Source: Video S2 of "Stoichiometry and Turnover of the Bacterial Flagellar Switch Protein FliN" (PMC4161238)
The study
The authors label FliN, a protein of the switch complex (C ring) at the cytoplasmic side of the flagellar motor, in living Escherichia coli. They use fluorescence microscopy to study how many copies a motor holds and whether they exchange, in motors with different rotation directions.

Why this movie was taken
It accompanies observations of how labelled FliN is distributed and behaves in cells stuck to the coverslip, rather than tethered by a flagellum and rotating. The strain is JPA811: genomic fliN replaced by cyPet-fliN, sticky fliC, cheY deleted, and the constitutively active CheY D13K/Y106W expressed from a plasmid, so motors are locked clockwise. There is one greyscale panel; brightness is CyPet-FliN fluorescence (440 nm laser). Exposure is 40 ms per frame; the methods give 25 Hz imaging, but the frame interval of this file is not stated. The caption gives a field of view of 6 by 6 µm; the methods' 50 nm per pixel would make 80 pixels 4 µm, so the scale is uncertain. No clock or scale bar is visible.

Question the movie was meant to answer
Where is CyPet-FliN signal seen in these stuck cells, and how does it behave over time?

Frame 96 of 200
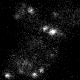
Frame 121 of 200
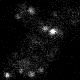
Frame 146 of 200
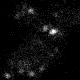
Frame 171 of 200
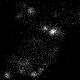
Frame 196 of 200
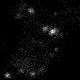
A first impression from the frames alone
Two FliN complexes wander slowly along the envelope and reverse, while other strong foci are fixed. Seen: the outer spot moves away from its partner around frames 74-103. The inner one moves the opposite way around frames 109-120. The gap is widest around frames 131-148, then partly closes by frame 171. Other strong foci stay in place throughout. Established elsewhere: free protein is far faster, and finished motors are held by the wall. Inference: these are large complexes in the inner membrane, such as C ring-bearing precursors without a rod locked in peptidoglycan, or membrane-associated aggregates. If precursors, they would show FliN assembling before anchoring in E. coli.

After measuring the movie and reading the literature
Some flagellar switch protein clusters drift along cells
In one stuck E. coli cell, two bright clusters of a flagellar motor protein separate and drift slowly back and forth along the cell edge while nine other measured clusters stay fixed, which is what the authors made the movie to show.

What would settle the biology is missing: there is no FliF, rod or hook marker and no mutant movie, so what the moving spots are made of, beyond FliN, is untested. What follows is about motion.

The flagellar switch ring is normally held in place because its rod passes through the cell wall. In this movie 2 of 11 measured FliN clusters, a pair in one cell, are not held. One partly saturated blob at the lower margin resolves into two spots at about frames 50-55, earlier than the first reader noted. The gap reaches 10.9 pixels at frames 135-147 and is mostly 8.0-8.6 after 171. The inner spot shifts about 3 pixels around frames 108-120 and partly returns. Over 36 frames the two have mean squared displacements of 4.5 and 2.1 square pixels; seven fixed foci have 0.08-0.22 and a dim, noisy eighth has 0.66 without growth. The field does not drift and the spots step independently. Fixed emitters that bleach unequally reproduced the displacement in 0 of 200 synthetic runs. At an assumed 25 Hz and 50 nm per pixel the diffusion constant is of order 0.002-0.004 square micrometres per second, though estimators disagree about twofold. Pausing between moves is not established.

In Video S3, from the counterclockwise-locked strain, 2 of 12 foci are clearly mobile and one creeps; a further spot that first looked mobile did not survive a re-fit. Mobile foci are thus seen in both stuck-cell movies, which were chosen by the authors to show them, so these fractions are not frequencies.

Unanchored FliM/FliN complexes at the membrane fit best. Whether they contain an MS ring, as precursors would, is about an even bet.

It is not new. The caption is 'Moving CyPet-FliN spots', and the Discussion reports such spots, absent without FliM, as possibly incomplete unanchored switch complexes. All three figures and both supplements were viewed; none tracks the spots. A 2025 Bacillus subtilis study shows early basal bodies moving and the rod stopping them, and cites a 2007 E. coli report that I could not open.

One lead is left. The inner spot is as bright as three strong fixed foci, above the paper's range for moving spots if those are single motors. There is no calibration, fixed foci vary about twelvefold, and neither mobile focus in S3 is that bright, so I rate it unlikely.

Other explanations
1. FliM/FliN multimers or fusion aggregates without an MS ring. FOR: the authors allow other unknown FliM/FliN multimers; nothing here marks an MS ring. AGAINST: FliN alone forms no spots without FliM, which leaves joint assemblies open; slow edge-bound motion suits the membrane (inference). About 40%.

2. Finished motors carried by cell rocking, drift or focus change. AGAINST: field drift within 0.1 px, independent steps, fixed neighbours. FOR: bottom-left focus wobbles slightly (growth 0.13 px2), far too little. Under 3%.

3. Unequal bleaching of fixed overlapping foci. FOR: before frame 50 the blob is saturated and its brightness relative to three fixed foci falls from about 1.9 to 1.55. AGAINST: after frame 81 each spot has a width (sigma 1.82, 1.73) within the fixed range (1.58-2.12), and 0 of 200 synthetic bleaching runs reached the real displacement. About 2%. It stays open for frames before 50.

4. Filament stub or loose neighbouring cell. AGAINST: the label is cytoplasmic FliN. Under 5%.

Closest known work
Nearest: PMC4161238 (source; opened): same movie, observation and proposal. Left over: only track and diffusion numbers for one pair.

PMC12153297 (opened by passages): B. subtilis FliM-GFP basal bodies, about 5% mobile in wild type, more soon after induction, about 20% in proximal rod mutants. This is essentially the rod test the first reader proposes; species and label differ.

Fukuoka et al. 2007 (not opened; only as cited in PMC12153297): E. coli basal bodies reported to move with free and restricted diffusion.

PMC13584718 (opened by passages): Salmonella FlgJ; its model has basal bodies mobile in the inner membrane before wall penetration. No mobility measurement in the passages read.

PMC10128058 (opened by search words): C ring stoichiometry; the words gave hits only in references.

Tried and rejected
Drift, correlated pair motion and unequal bleaching of fixed emitters after frame 81 rejected. Pause-and-step not established. A third mobile focus in S3 did not survive a re-fit. 'Ten to fifty times the fixed foci' was too tidy: against the seven quiet foci it is about 9-56 times, against the noisiest only 3-7. Fits before frame 50 are not trusted, so one or two starting objects is undecided. S1 cannot test the claim.

